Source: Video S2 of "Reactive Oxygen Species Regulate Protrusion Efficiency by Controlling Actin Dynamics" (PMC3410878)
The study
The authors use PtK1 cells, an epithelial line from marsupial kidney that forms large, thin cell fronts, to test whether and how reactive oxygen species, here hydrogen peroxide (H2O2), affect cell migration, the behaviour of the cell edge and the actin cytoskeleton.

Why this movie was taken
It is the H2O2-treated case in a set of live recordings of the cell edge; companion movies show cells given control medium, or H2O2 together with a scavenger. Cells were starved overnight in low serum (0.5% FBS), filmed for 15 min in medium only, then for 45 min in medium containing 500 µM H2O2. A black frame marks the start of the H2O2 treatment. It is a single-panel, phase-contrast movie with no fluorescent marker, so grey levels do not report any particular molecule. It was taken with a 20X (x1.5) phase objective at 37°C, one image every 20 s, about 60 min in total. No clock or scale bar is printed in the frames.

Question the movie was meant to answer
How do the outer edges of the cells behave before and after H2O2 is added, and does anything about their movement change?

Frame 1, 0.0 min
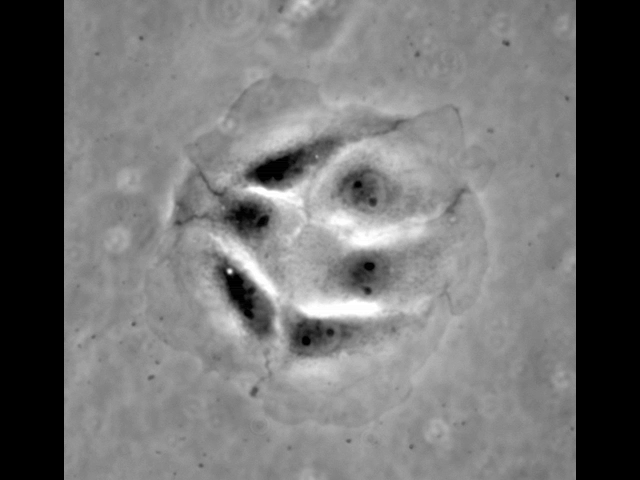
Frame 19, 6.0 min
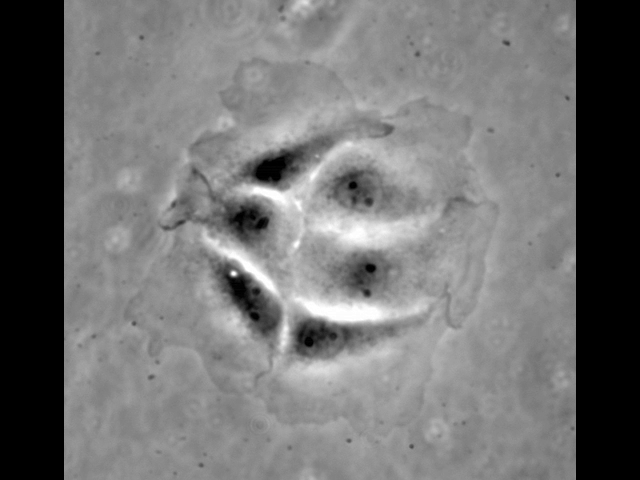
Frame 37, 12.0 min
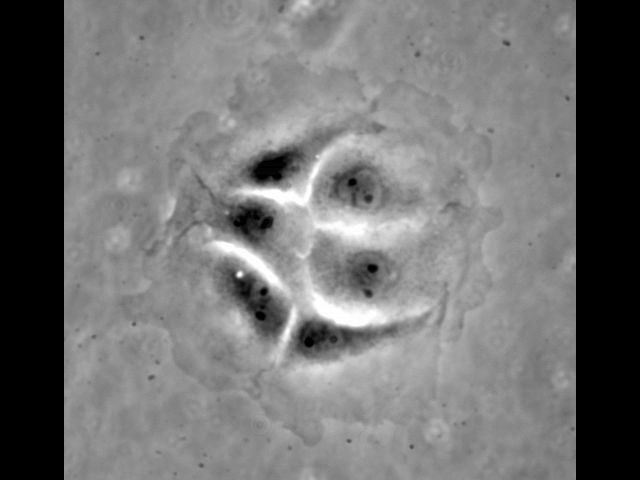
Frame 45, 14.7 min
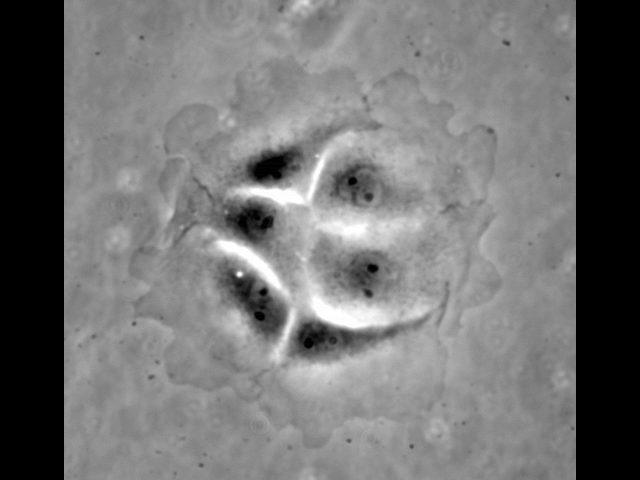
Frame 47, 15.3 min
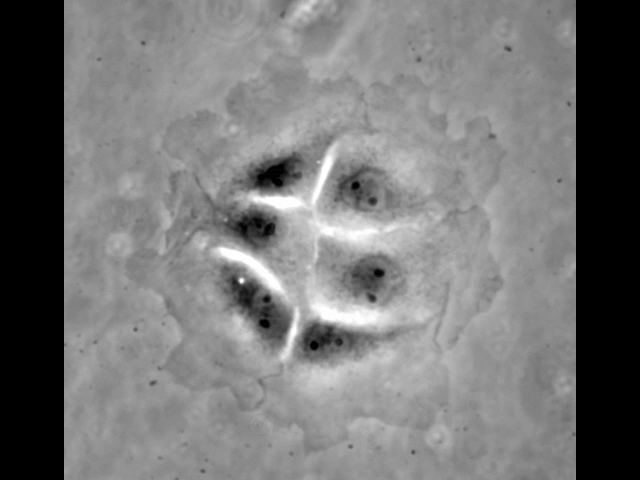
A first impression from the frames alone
The border between the two upper cells pivots from oblique to radial, starting before H2O2. Frames: at 0 min the upper cell has a long dark tapering tail along the shoulder of the upper-right cell, and the dark line where the two meet at the rim lies far toward the right side. The tail shortens through the baseline. The rim contact slides steadily toward the upper cell (fastest in the first few minutes, still drifting after 25 min), and the bright border becomes a short radial line. The two rim contacts of the right-hand cell stay nearly in place. Inference: the upper-right cell gains free edge at its neighbour's expense, by junction sliding or by an overlapping tongue being withdrawn. This baseline rearrangement could set up the later cleft at the same place, independently of H2O2. The notes describe lobes on these cells but not this exchange of territory.

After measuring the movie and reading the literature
Cell border shifts along island rim before peroxide
In one of six outer cell contacts of a small kidney-cell island, the meeting point of two neighbours slid along the rim, roughly half of its path before hydrogen peroxide was added, and slower slides were seen at 9 of 18 contacts in three companion movies.

What cannot be shown comes first. Mechanism needs membrane or cadherin labels, which this phase movie lacks, and a causal link to the later cleft is untested. The event is one contact of six in one island.

A six-cell island of PtK1 kidney cells starts with its uppermost cell drawn into a long dark tail along the shoulder of its upper-right neighbour. The tail recedes, and the rim point where the two cells meet moves towards the uppermost cell. By hand picks it turns 15 of 24 degrees before treatment, about 18 of 30 um. An automatic trace of the inner border line gives less: 18 of 49 px before treatment, 9 px across the black frame, 22 px after. Roughly half is therefore pre-treatment. The trace slows from 0.74 to about 0.36 um/min, so peroxide neither starts nor speeds it. Drift is negligible in the baseline.

Parts of the first reading fail. Movement is quickest at about 3-10 min. The bright border does not swing steadily; its outer end straightens across the black frame, where the tail nearly vanishes, the stage shifts 5 px and the image changes as much as in 5-10 min of baseline. Unrecorded time, refocus or both are likely. The right-hand cell's lower contact also wobbles about 15 degrees.

Close views show the upper-right cell extending a lobe outside the tail tip from about frame 11, the uppermost cell's lobe advancing from the left, and the two meeting at a notch by about frame 30, with the tail tip 4-6 um beyond it. I infer withdrawal of an overlapping tail and a rebuilt contact; sliding is possible too.

Elsewhere, 9 of 18 readable contacts moved 8 degrees or more in the hour: 3 of 6 in medium control, 2 of 5 with scavenger, 4 of 7 with UO126. Against generality, 0 of 18 moved 15 degrees within its baseline, and an oblique border became radial in only one other movie, scavenger, after treatment. The fast early phase may be recovery from handling. The cleft opens beside the same junction but about 30 px from its pre-treatment place.

The paper is silent on borders. Fig. 1G shows both endpoints; by eye its 'No treatment' panel is near frame 1, not the last pre-treatment frame, so the pair includes baseline change. Junction-based lamellipodia (PMC6119192) and junction slippage (PMC8887740) cover the principle. This is an ordinary rearrangement, useful mainly as a caution about the figure and the discontinuity.

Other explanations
1. Pure sliding of an existing junction (about 20%; probable contributor later). For: continuous trace in frames 48-120. Against: notch forms where two lobes meet, with the tail tip separate. 
2. Dorsal fold in one cell, true border radial from the start (about 10%). Against: tail is continuous with the uppermost cell's body and its end passes in time into the later border line. Not excluded without a membrane label.
3. Drift, focus or medium exchange (about 5% for the baseline movement; likely for part of the straightening and tail loss between frames 45 and 47). Baseline drift <=0.2 px; image jump.
4. H2O2 response: <5% for onset. It may still affect later movement: by the automatic trace about 45% of the path follows treatment, and one island cannot separate this from time.
5. Recovery from handling before filming, such as a medium change or the move to the stage: about 30%, compatible with the best account, and would explain why the fast phase is unmatched. Not testable from the file.

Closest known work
Nearest opened: PMC6119192 (zebrafish endothelium). Same: cells move along each other by lamellipodia at junction ends that make a new junction in front, which merges with the old one. Differs: in vivo endothelium, labelled VE-cadherin and ZO1, no free rim. Left as new here: one example at the free rim of a PtK1 island, unlabelled. 
PMC3410878 (source, opened): same movie and endpoints, border not described. PMC8887740 (opened): model in which vertices slide along cortices and adjacent junctions exchange length; theory, confluent tissue. PMC7140442 (opened): IAR-20 epithelial contacts stay stable until EGF brings overlapping lamellae within 5-10 min; here the change precedes the stimulus. PMC8265563 (opened, review): lamellipodia derived from adherens junctions help epithelial cells move. PMC4509518 and PMC4320108: search abstracts only, not opened. In 7 searches I found no paper measuring free-edge exchange in PtK1 islands; this covers only open PMC titles and abstracts.

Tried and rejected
Automatic tail-tip threshold jumped columns outside frames about 11-35, so the gradient trace and hand picks are used; they disagree on how much precedes treatment, and both are given. First ridge script failed. Ridge angle at outer radii invalid in about frames 80-108, and at R=110 after about frame 158. Far-right corner in frame 1 as the contact: rejected. Frames 45 and 47 as 40 s apart: doubtful, since the image changes as much as in 5-10 min of baseline; a similar jump occurs in the scavenger (6.7 against 2.1 per 2 frames) and UO126 movies (8.2 against 2.5), less in the control (3.1 against 1.25). Counts in other movies are single readings from polar plots; one UO126 contact next to a bead was left out as ambiguous.

